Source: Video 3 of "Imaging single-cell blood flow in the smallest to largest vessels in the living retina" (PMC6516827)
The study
The authors use adaptive optics scanning light ophthalmoscopy in anaesthetised, normal C57BL/6J mice to image blood cells without dye and measure their speed automatically.

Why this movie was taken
It shows the analysis of one 25.3 µm arteriole at 20 cardiac phases. One line crossing the vessel obliquely was scanned at 15 kHz (796 nm backscatter); stacked lines form a space-time image (space vertical, time horizontal). Bright streaks are moving blood cells; streak slope gives velocity. Colour is velocity, 5 (blue) to 27 (red) mm/s. Top: 10 s recording (bars 300 ms, 60 µm). Middle: purple box enlarged, one cardiac pulse (bars 10 ms, 25 µm). Bottom left: red box, about 12 ms, raw and with overlay (bars 3 ms, 10 µm). Bottom right: average cardiac cycle (35 cycles), red dot marking the current phase, and velocity across the vessel at that phase; shading is mean ± SD. Frames step through phases of an averaged cycle, not continuous real time.

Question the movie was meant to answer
How does blood cell velocity vary across the vessel and with cardiac phase?

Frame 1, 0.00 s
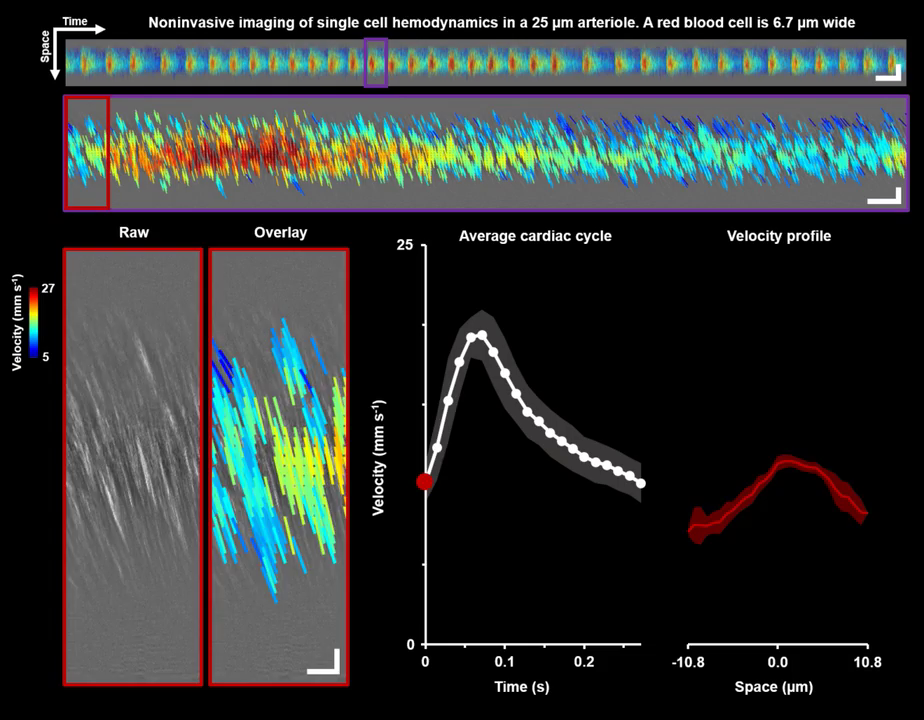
Red blood cells are being driven through a retinal arteriole only about four cells wide (25.3 µm against 6.7 µm). Each heartbeat sends a pressure pulse down the arterial tree. Because the arteriole offers little elastic storage of its own, flow here should follow the pulse but not stop in diastole, when recoil of the larger arteries upstream keeps pushing blood. Drag at the endothelial wall slows the outer cells, while crowded, deformable red cells shear past one another near the axis. The experiment asks how these two influences, pulse and wall, set each cell's speed. Cells scatter the infrared light themselves, so each leaves a streak without dye.

The vessel is now at end-diastole, the slowest point of the averaged cycle, yet cells still travel at about 10 mm/s, roughly half the later peak of about 19. Axial cells move near 11–12 mm/s and the outermost measured ones near 7–8, a blunted profile that does not reach zero, partly because sampling stops short of the wall, where a cell-poor plasma layer probably lies. Within the 12 ms sample, the central cells speed up toward its end, suggesting that the systolic upstroke is already arriving. The average cycle of 0.27 s means about 220 beats per minute, slow for a mouse and consistent with anaesthesia. The heart is not regular, though: pulses in the 10 s record are spaced from about 0.23 to 0.38 s, and the example beat lies where they come fastest.

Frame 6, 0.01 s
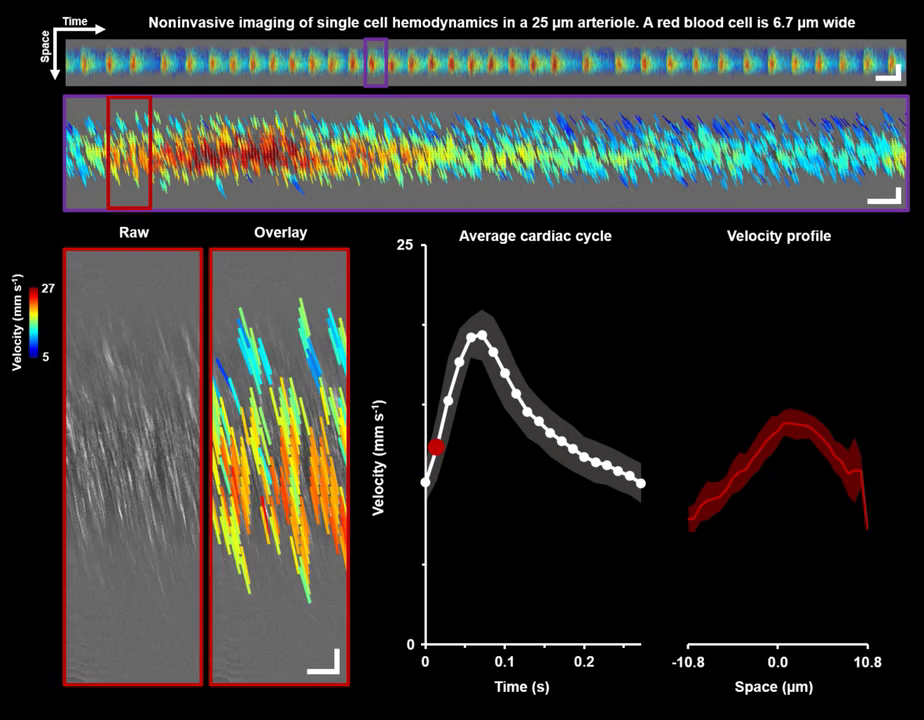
The systolic pressure wave is now accelerating the whole cell column. Mean speed rises from about 10 to 12 mm/s in roughly 14 ms, supporting the earlier reading that the upstroke was arriving. In the example beat, streaks are steeper and many axial cells already travel near 20 mm/s, well above the 35-beat average. Part of that gap is a smeared average: beats of unequal length blur together, and single beats climb more steeply than their mean. The example beat, at about 0.24 s, is also shorter than the average 0.27 s.

Axial cells gain most, from about 11.5 to 14 mm/s, while those at the extreme edge of one margin gain less than 1, so neighbouring layers shear faster. In a vessel this narrow, viscosity spreads momentum across the lumen in well under a millisecond, so inertia should not let the core outrun the margins; the profile should scale up nearly together, with the largest absolute gain on the axis. Shear on the endothelium is probably rising too. The sudden drop at the other margin probably reflects few cells sampled there.

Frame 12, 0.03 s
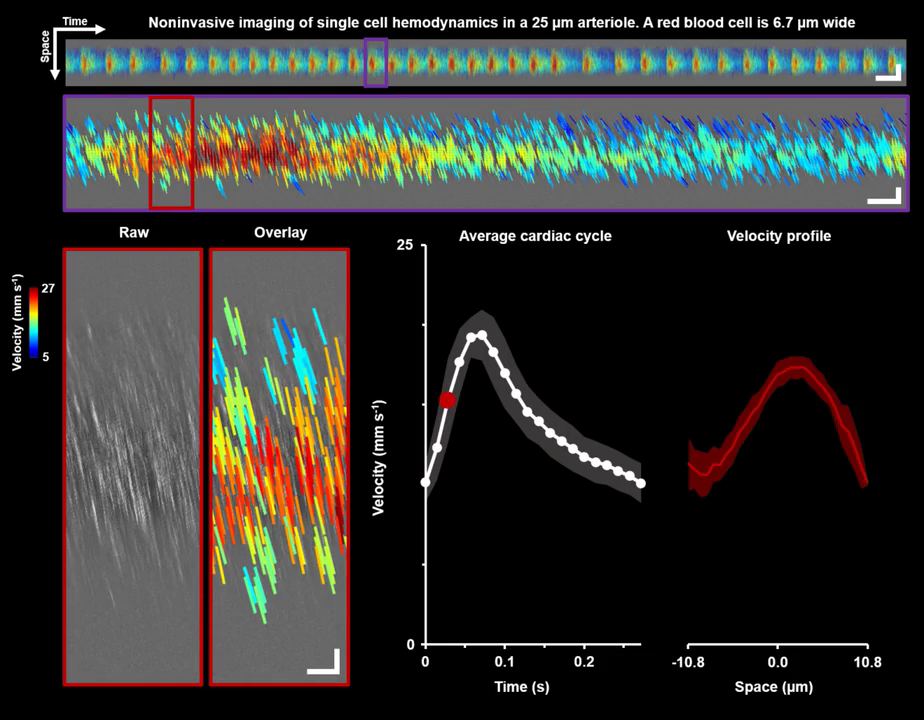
The arteriole is now in the fastest part of its systolic upstroke. Mean cell speed rises from about 12.3 to 15.2 mm/s in one phase step of about 14 ms, more than in the step before. Because viscosity dominates here, speed should track the local pressure gradient almost instantly, so this climb probably reports how quickly that gradient is growing.

The marginal cells now catch up: they gain about 3 mm/s, reaching roughly 10–11, while axial cells gain about 3.5, reaching about 17.5. This fits one profile scaling up as a whole, and suggests that the small marginal gain noted earlier was mostly sparse sampling; the abrupt edge drop is also gone. In the example beat, axial cells exceed 20 mm/s, with slower cells still on both flanks.

The fastest cells again run about 2 µm off the measured centre. At such low inertia, uneven cell packing from an upstream branch could cause this, as could a slightly misplaced vessel centre.

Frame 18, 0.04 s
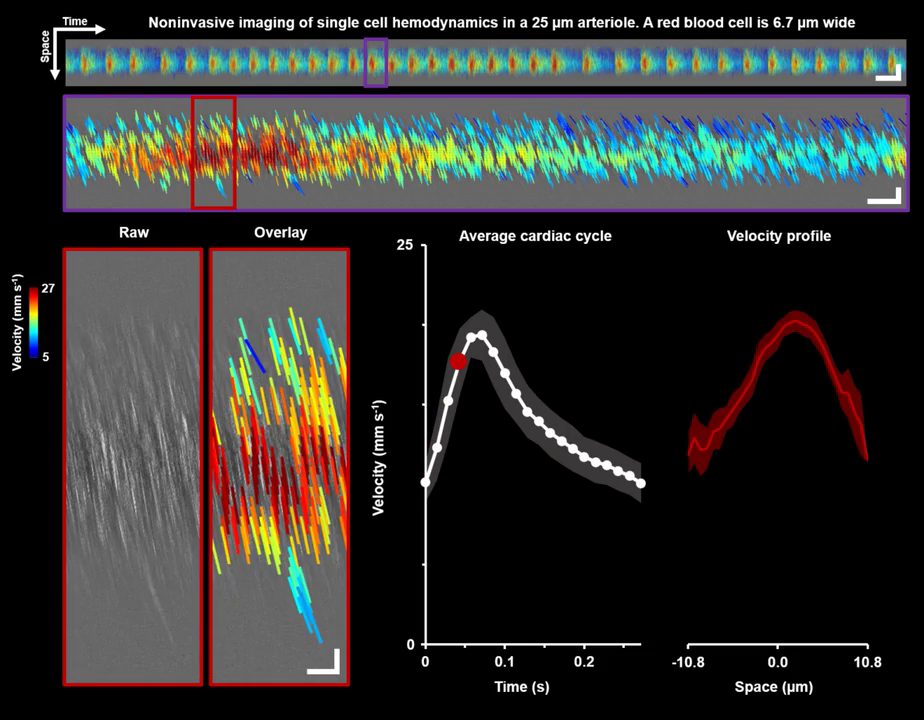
The arteriole is nearing its systolic peak, and its cell column is still accelerating but less steeply. Mean speed rises from 15.2 to about 17.7 mm/s, a gain of 2.5 against 2.9 in the previous step. In this viscosity-dominated flow, the driving pressure gradient is probably approaching its maximum.

Axial cells rise from about 17.4 to 20.2 mm/s and most marginal cells from 10.5–11 to about 12–12.4. Both gains are near 15%, the strongest support yet for one profile scaling up as a whole. Speed differences between layers widen in absolute terms, so wall shear probably keeps rising. The peak stays about 2 µm off the measured centre, so that asymmetry is not a passing fluctuation.

In the example beat, many axial cells reach about 25 mm/s, again above average. At one margin, a shallower streak slows outward to roughly 10 mm/s, probably a cell in the slow layers near the wall. An isolated, still slower track on the opposite flank lies among faster cells and may be a measurement error.

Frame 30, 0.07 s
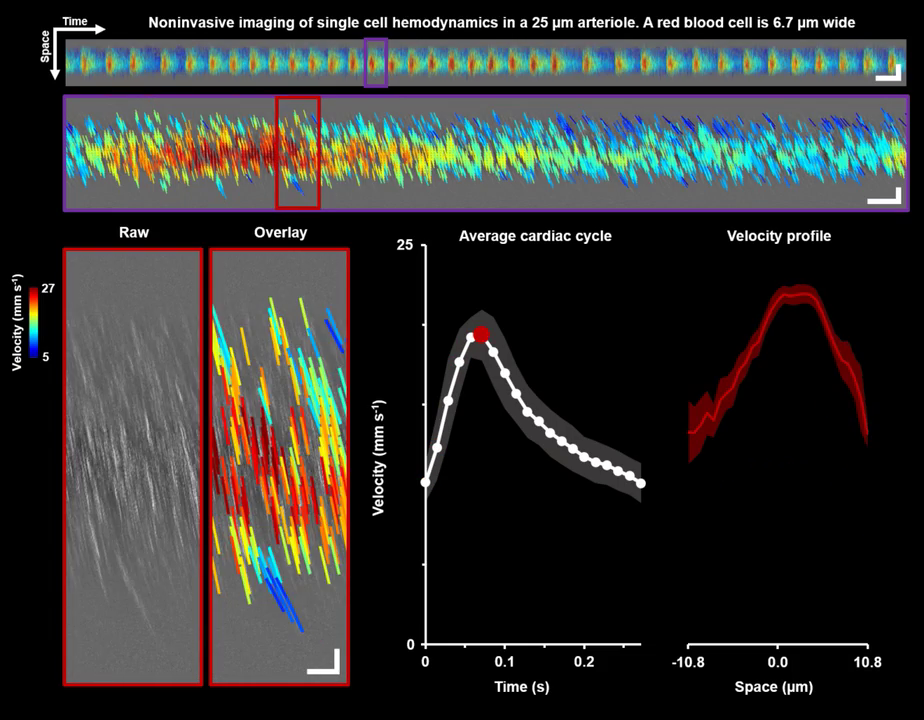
The arteriole has reached its systolic peak, about a quarter of the way through the averaged cycle. Mean speed rises to about 19.2 mm/s and then barely further, to 19.4, so the driving pressure gradient is probably near its maximum.

Axial cells reach nearly 22 mm/s and the outermost measured cells about 13, each a little under twice its end-diastolic speed. The pulse has therefore scaled nearly the whole profile, and wall shear is probably near its maximum too. The fastest speeds now form a flat top about 3–4 µm wide, still off the measured centre. Crowded red cells moving almost together could blunt it, but so could averaging beats that peak slightly apart.

The example beat has already turned over: axial cells begin this sample near 25 mm/s, but many are slower by its end. That fits a beat shorter than average, whose peak therefore comes sooner; its peak is only slightly higher than those of most beats in the record. Slow streaks at both margins, down to about 7 mm/s, show that wall drag persists at peak flow.

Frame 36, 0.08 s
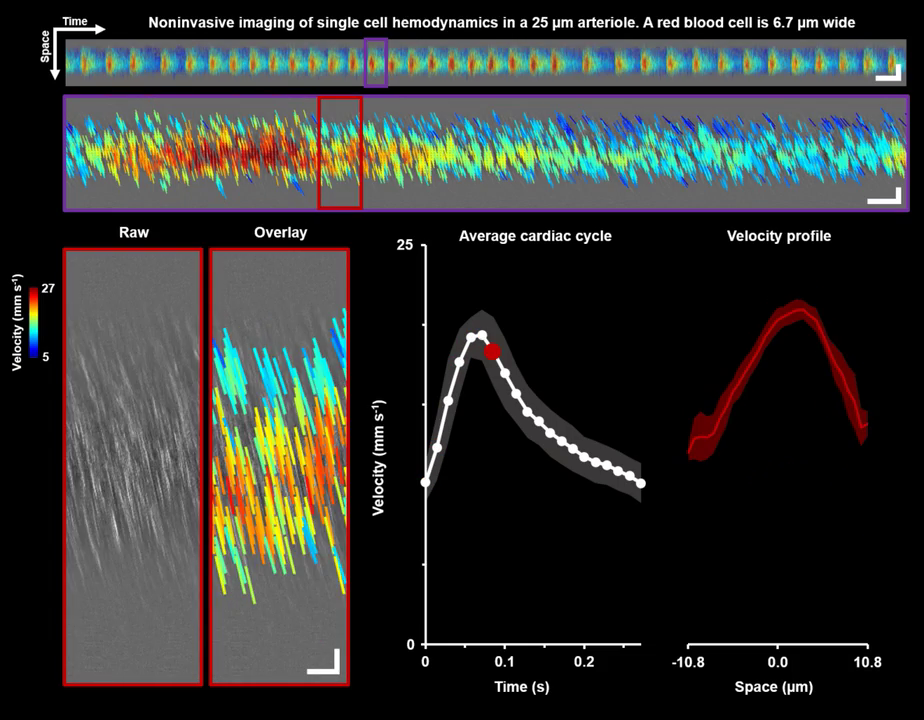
The arteriole has passed its systolic peak and its cell column has begun to slow. Mean speed falls from about 19.4 to 18.3 mm/s, a loss of roughly 1 mm/s, well under the 2.9 gained in the steepest upstroke step. Viscosity leaves these cells almost no momentum to coast on, so the driving pressure gradient is probably already falling, but slowly, with the distended upstream arteries likely still pushing blood forward.

Axial cells drop from nearly 22 to about 21 mm/s. One flank loses closer to 1.6, while its sparsely sampled edge barely changes. The flat top has become a rounded crest about 2 µm off centre. A plug of crowded cells should not vanish within one phase step, so the plateau was more likely an effect of averaging or sampling.

In the example beat, most axial cells now travel at about 18–22 mm/s, no longer above average, as expected of a shorter beat that turns over sooner. Cells toward one margin have slowed to about 12–14.

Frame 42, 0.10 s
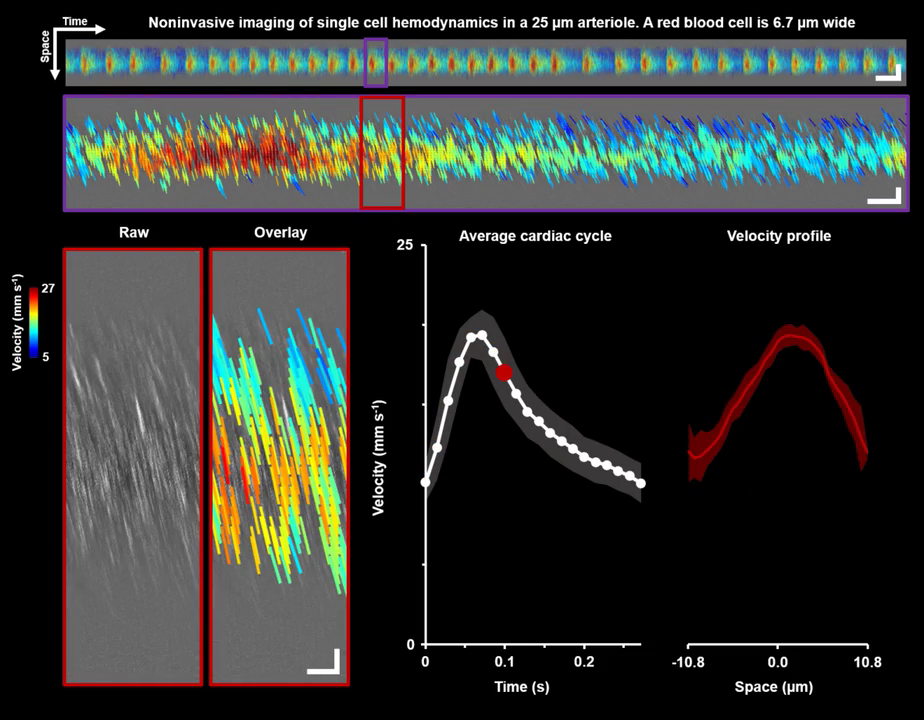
The arteriole is now clearly in systolic decline, with its cell column slowing faster than just after the peak. Mean speed falls from about 18.3 to 17.0 mm/s, a loss of 1.3 against 1.1 in the previous step. These cells cannot coast, so the driving pressure gradient is probably falling faster too. The decline is still less than half as steep as the fastest upstroke, probably because recoil of the upstream arteries keeps the gradient from collapsing.

Axial cells drop from about 21 to 19.4 mm/s, roughly 8%, and most marginal cells to about 12, a loss of roughly 5–10%. The profile is therefore shrinking much as it grew, and wall shear is probably easing. The fastest cells remain about 2 µm off centre.

In the example beat, the fastest axial cells go from about 22–24 to mostly 17–21 mm/s within the sample, while cells along one flank slow to about 8–13. One strongly scattering cell there goes unmeasured; whether orientation or cell type makes it bright is unclear.

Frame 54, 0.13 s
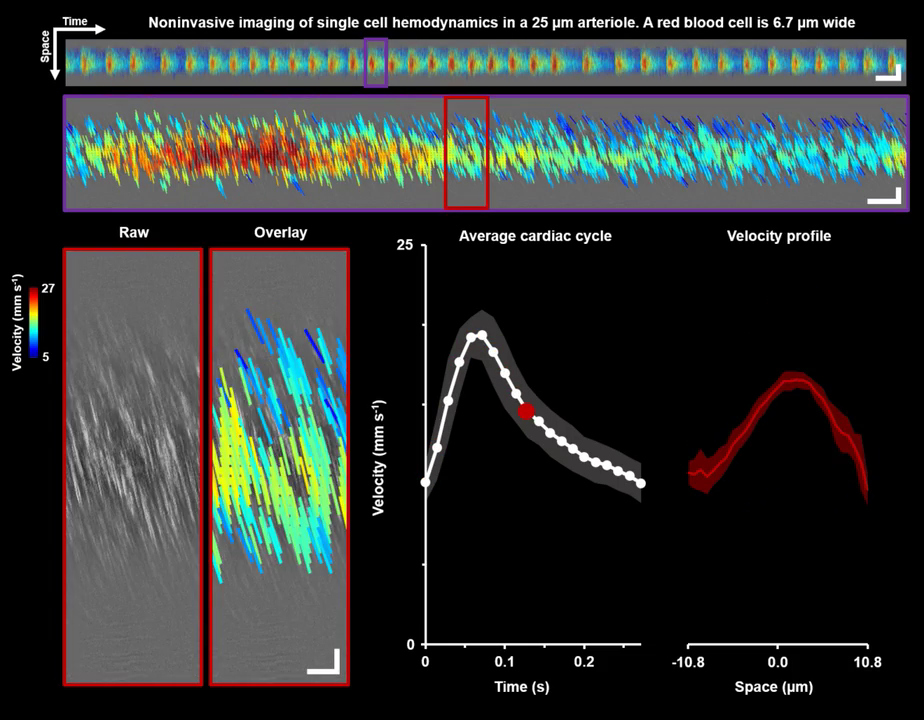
The arteriole is moving from the steep systolic fall toward slower diastolic runoff. Mean cell speed drops from about 17.0 to 15.7 and then 14.6 mm/s, so the loss per step has stopped growing. About half of the systolic gain is now gone, only some 55 ms after the peak, and the averaged curve takes the remaining 145 ms or so to lose the rest. Ejection is probably fading as an upstream driver, leaving recoil of the larger arteries to push the cells. The mean shows no clear dicrotic notch, though small-vessel damping or averaging could hide one.

Axial cells fall from about 19.4 to 16.5 mm/s, near 15%. The margins lose roughly 10% and 16%, about the same on average, so the profile is still mostly scaling down and wall shear is probably easing.

In the example beat, axial cells now travel at about 14–18 mm/s, close to average, while some cells along one flank drop to about 7–10.

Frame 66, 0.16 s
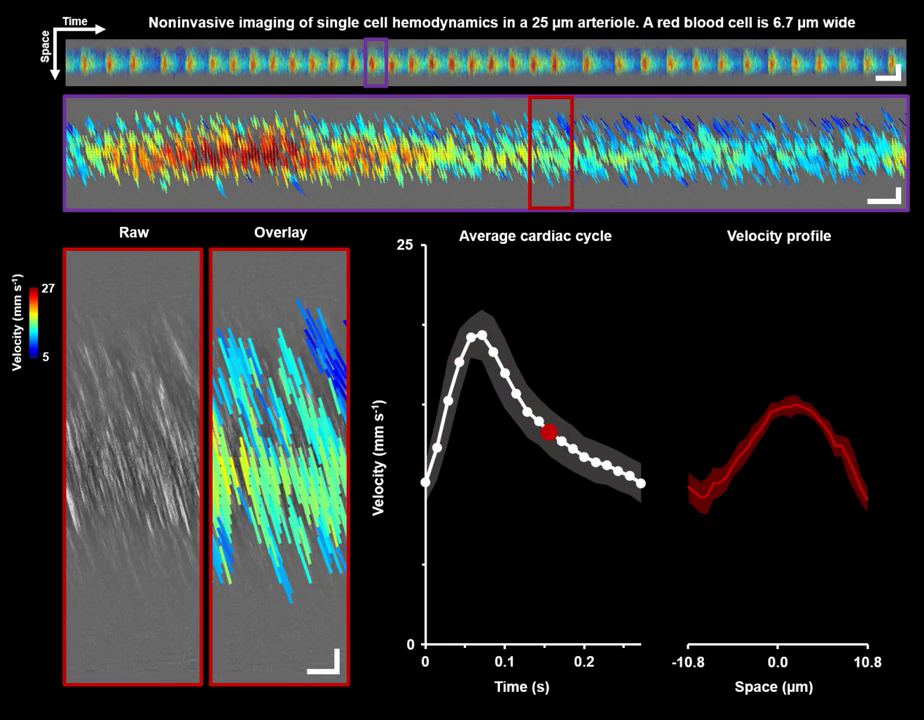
The arteriole has entered diastolic runoff, its cell column losing speed about half as fast as before. Mean cell speed falls from about 14.5 to 14.0 and then 13.2 mm/s, or roughly 0.6–0.7 per step against 1.1 earlier. Ejection is probably over or nearly so, and the recoiling upstream arteries drain through the small vessels, so the pressure gradient should fall more gently as their stored volume runs down. The uneven steps lie well within beat-to-beat spread and do not show a dicrotic notch.

Axial cells drop from about 16.5 to 15 mm/s, near 9%, and the outermost measured cells by about 7–10%, to 9–10. The profile is still shrinking largely in proportion, so wall shear is probably easing with it.

In the example beat, most axial cells travel at about 14–17 mm/s, while a group of neighbouring tracks at one margin slows to about 6–9. Overlapping tracks like these largely re-measure the same few cells, so their agreement alone proves little; wall drag is supported more by slow tracks returning to this margin phase after phase.

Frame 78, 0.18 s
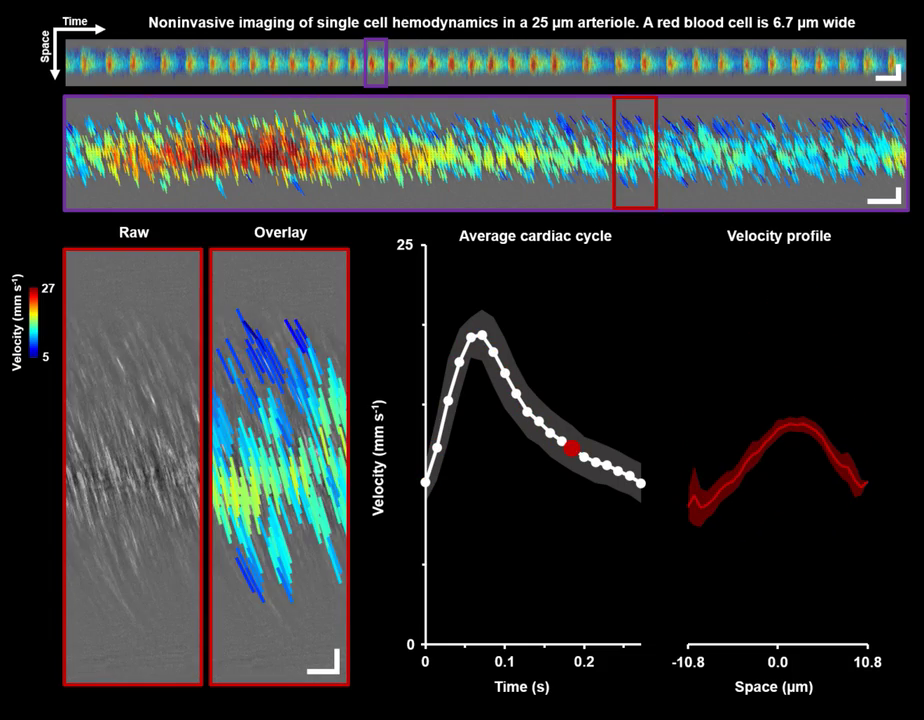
The arteriole is draining more gently as diastole proceeds. Mean cell speed falls from about 13.2 to 12.7 and then 12.3 mm/s, so each step costs slightly less than the last. A slowing loss is what one would expect if recoiling upstream arteries drive the flow: as they give up stored blood, both their pressure and the outflow it drives fall more slowly. Some 2 mm/s of the roughly 9 mm/s systolic gain remains.

Axial cells drop from about 15 to 13.9 mm/s, around 7%, matching the mean. The margins disagree: one falls to about 8.7 while the other's extreme edge rises from about 9 to 10. Their uncertainty and sparse sampling make local cell differences likelier than a new flow pattern.

In the example beat, axial cells mostly run at about 12–17 mm/s, with slower tracks of about 6–10 along both flanks. Wall drag therefore still orders the cells by speed while the pulse fades.

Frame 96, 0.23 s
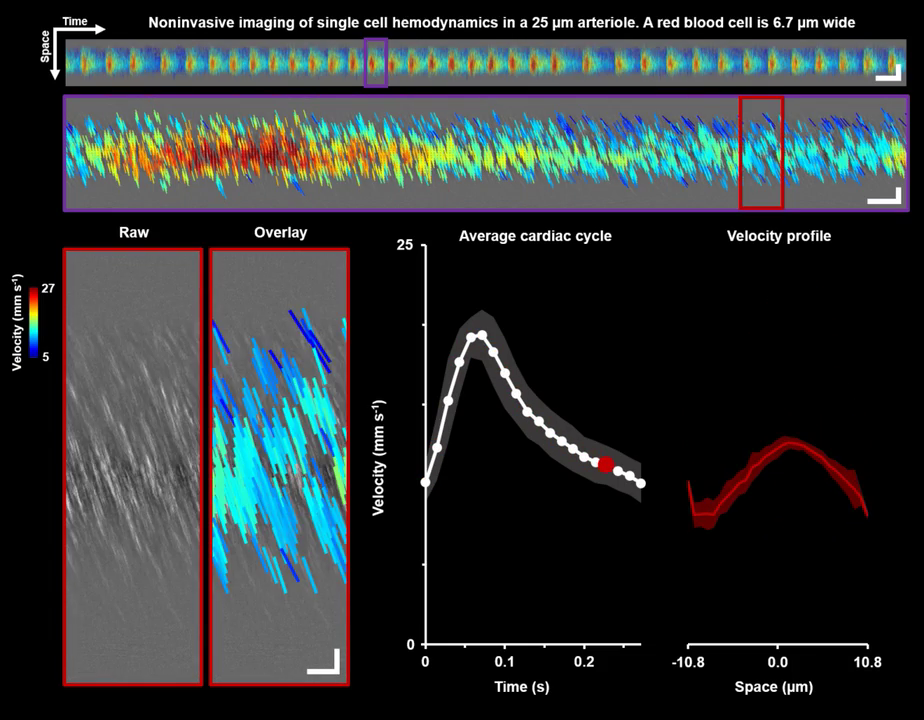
The arteriole is in late diastolic runoff, and its cell column has almost settled to its baseline speed. Mean cell speed falls from about 12.2 to 11.2 mm/s in successively smaller steps (about 0.5, 0.3 and 0.2), leaving only some 12% of the systolic gain. This still fits upstream arteries draining stored blood more slowly as their pressure falls, though a loss this small lies well within beat-to-beat spread.

Axial cells drop from about 13.8 to 12.6 mm/s and remain roughly 1.1 times the mean, as at peak flow, so the pulse has changed the profile's height far more than its shape. The odd rise at one extreme edge has gone, and a similar one appears at the opposite edge, which supports sparse sampling rather than a new flow pattern.

In the example beat, most axial cells travel at about 11–14 mm/s, near average, while a few tracks at one margin run at about 6–8. Wall drag therefore persists close to end-diastole.

